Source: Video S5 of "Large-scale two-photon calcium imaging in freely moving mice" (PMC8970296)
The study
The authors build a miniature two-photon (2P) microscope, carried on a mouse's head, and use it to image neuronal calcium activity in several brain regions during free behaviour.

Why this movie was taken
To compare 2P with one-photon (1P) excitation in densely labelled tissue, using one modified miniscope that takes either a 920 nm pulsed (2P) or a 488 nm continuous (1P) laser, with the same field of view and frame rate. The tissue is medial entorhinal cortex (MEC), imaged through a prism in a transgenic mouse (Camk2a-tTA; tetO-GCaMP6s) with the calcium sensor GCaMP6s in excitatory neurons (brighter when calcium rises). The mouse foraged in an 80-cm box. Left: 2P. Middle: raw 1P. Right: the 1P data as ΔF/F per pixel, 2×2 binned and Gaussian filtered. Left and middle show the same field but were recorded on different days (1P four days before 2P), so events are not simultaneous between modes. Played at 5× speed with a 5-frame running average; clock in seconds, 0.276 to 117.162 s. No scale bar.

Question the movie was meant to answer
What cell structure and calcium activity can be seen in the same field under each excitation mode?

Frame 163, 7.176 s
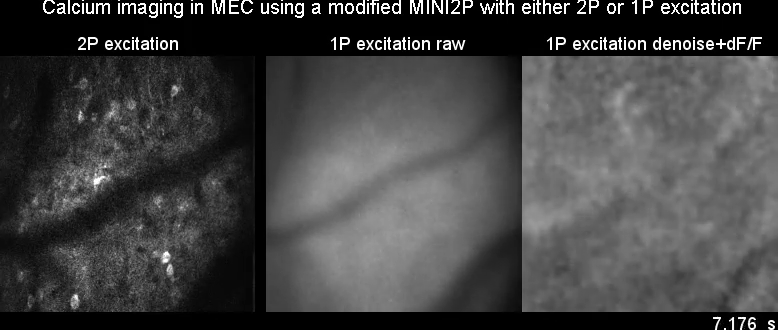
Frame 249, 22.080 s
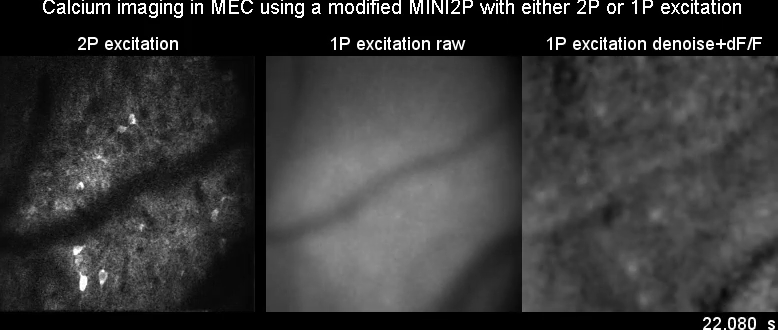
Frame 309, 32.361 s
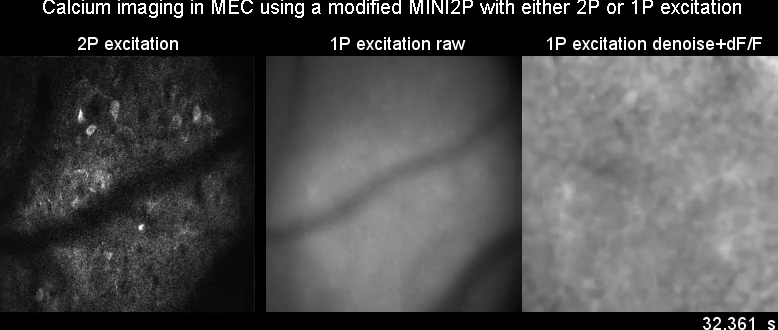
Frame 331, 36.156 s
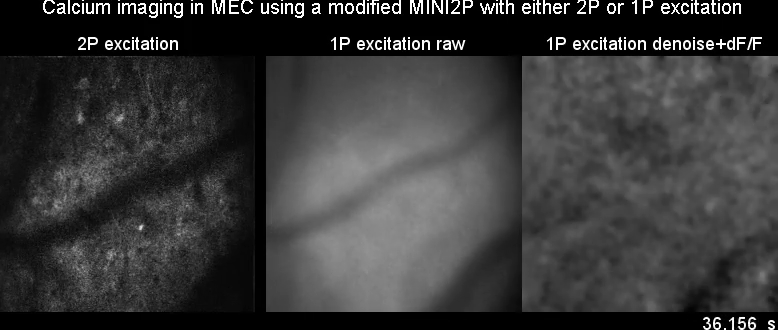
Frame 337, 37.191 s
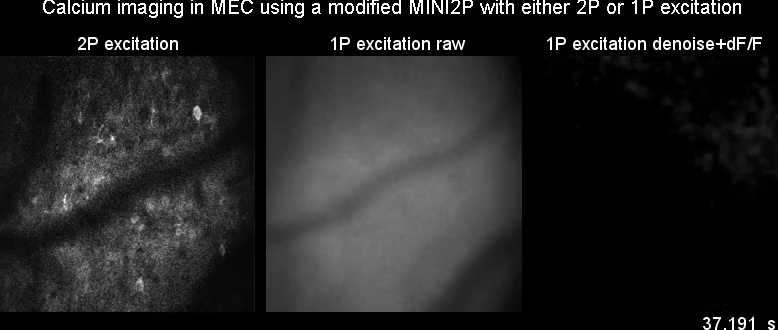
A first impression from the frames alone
Some recurrent 1P hot spots lie at nearly the same tissue positions as recurrent 2P neurons recorded four days apart. Seen by eye in the sheets: a compact 1P spot, or two close ones, recurs at the left site (about 3.5, 13.8, 20-22, 30.4, 43-45, 53.8, 94 and 100.7 s). In 2P a soma near the same place is bright at about 13.8, 33.7, 53.8, 73 and 102 s. A second 1P spot (46.9 and 53.8 s) falls close to the very bright 2P soma of 0.3 s, which is bright again near 13.8, 53.8 and 90 s. Inference: the most visible 1P spots may be unusually active cells seen through the haze on both days, so a partial cross-mode match may be possible where the summary assumed none. Other 1P spots, such as the one below the vessel at 22-23.5 s, have no obvious 2P partner, and the left site is crowded, so chance overlap is a real risk.

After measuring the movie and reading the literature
About half of one-photon spots match known neurons
After correcting a shift of about 34 µm between two recordings made four days apart, 26 of the 40 strongest flickering spots in a hazy one-photon movie pair with a neuron active in the sharp two-photon movie, where about 11 would by chance, but the two by-eye matches on the uncorrected panels do not hold up.

Two limits first. There is no simultaneous or same-day recording in both modes, so no single cell pair can be proved. There is no activity-independent label, so 'more active' cannot be fully separated from 'better labelled or focused'. One mouse, 117 s per mode.

Video S5 shows entorhinal neurons by 2P and the same field four days earlier by 1P. The first reader thought two recurrent 1P spots sat on recurrent 2P neurons.

The spots are real. With local background removed, the 1P ΔF/F panel shows many soma-sized sites. The left one rises at 3.0, 13.4, 43.0, 53.7, 93.4 and 100.6 s, the mid-field one at 46.8 and 53.7 s among others; sites fire independently of one another and only weakly follow global brightness.

The stated position match is wrong. The panels are offset: mean images put 2P tissue 9 px right and 13-14 px down, and the vessel moves down 10-20 px, about 34 µm in all. On raw panels activity maps do not correlate (-0.03) and mutual pairs are 12 of 40 against 11.1 by chance. The mid-field spot and the bright soma 3 px away on screen are about 45 µm apart in tissue.

The broader inference survives. Activity maps give one sharp peak at about (9,15), separately in four sub-regions and two 1P halves. Mirrored, rotated and transposed maps and three unrelated fields give none. After registration 26 of the 40 strongest 1P spots form mutual pairs with 2P cells, against 10.6 in shifted controls (maximum 22); mean-image registration, not tuned on activity maps, gives 23 (maximum 22). A shift learned on one side of the vessel matches 16 of 26 and 5 of 14 spots on the other (chance 3.8 and 0.7). So about half the spots are true matches; 14 of 40 have no mutual partner.

More active 2P cells give larger 1P transients (119 cells, rho 0.49 and 0.53), and 17 of the 26 pairs fall on the strongest third. This survives regressing out brightness and position (0.49, 0.53). Cross-day agreement (0.37) is not distinguishable from within-mode agreement (0.44, 0.37; wide intervals). That activity is the cause is untested. Two tests, median intensity and skewness, did not support the match.

The paper compares populations, and S6F shows maps side by side without matching. Matching 1P with 2P neurons was shown in sparsely labelled, anaesthetised visual cortex (PMC6448874). What remains new is this dense, freely moving MEC case, and a warning that 'same field' panels need registering first.

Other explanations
1. Chance overlap in a crowded band. Accounts for the raw-panel matches, including the reader's mid-field pair (12 of 40 against 11.1), and for perhaps 5-11 of the 26 registered pairs. As the whole explanation: under 2%, because sub-regions agree, held-out matching works and controls fail.
2. Motion or illumination flicker of fixed bright somata. Vessel-edge lines in the 1P variance map look like this and were masked. Spots should then follow brightness or one another; they do so weakly or not at all. Motion itself was not tracked in the 1P panel. About 3%.
3. Same cells, but better labelled or focused rather than more active. Competes only with the activity reading. Baseline brightness alone gives rho 0.25, just over its shifted 95th percentile of 0.23; regressing out brightness leaves the relation, but baseline is an imperfect proxy for labelling and depth. About 40% as sole cause of the rank relation.
4. Shared display or scan pattern. Would peak at zero shift; it does not (-0.03). Under 1%.

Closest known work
PMC6448874 (opened), nearest. Same: 1P miniscope and 2P imaging of GCaMP6s cortical neurons, same cells identified in both using vessels, 488 neurons in 8 mice, response amplitude and SNR correlated across modes. Different: anaesthetised V1, sparse labelling, wide-field 1P, benchtop 2P, evoked responses, matching by morphology. Left as new: a statistical match in densely labelled MEC during free foraging, with scanned 1P in the same miniscope, from spontaneous activity four days apart, in one mouse; and the 34 µm offset in this published comparison.
PMC8970296 (source, opened): 2P-to-2P matching only.
PMC8387150 (opened): ΔF/F amplitude per CA3 neuron correlates day to day (rho 0.34-0.54); 2P only.
PMC11992088 (opened): aligns 1P sessions using vessels and neurons; 1P to 1P.
PMC10874432, PMC13167110, PMC7438060, PMC8851479: search results only, not opened.

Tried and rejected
Raw-panel matching: no better than chance. Median 1P value at 2P cells: 3.36, shifted mean 2.96 but maximum 3.39, so not decisive. 2P skewness: rho -0.15, like shifted controls. Mean-image registration gives fewer mutual pairs (23 of 40) than activity registration (26), which was tuned on the same maps. Full affine added little (0.426 against 0.423). My earlier wording that 1P-visible cells are 'largely' the most active in-plane neurons was too wide: 17 of 40 spots fall on the strongest third of 2P cells and 14 have no mutual partner. Black or near-white ΔF/F frames were dropped (262 of 340 kept under a check limits, similar), so 1P traces lack about 36-42 and 58-68 s. S6F ROI outlines were viewed, not digitised, so the 30-min ROI sets are untested.

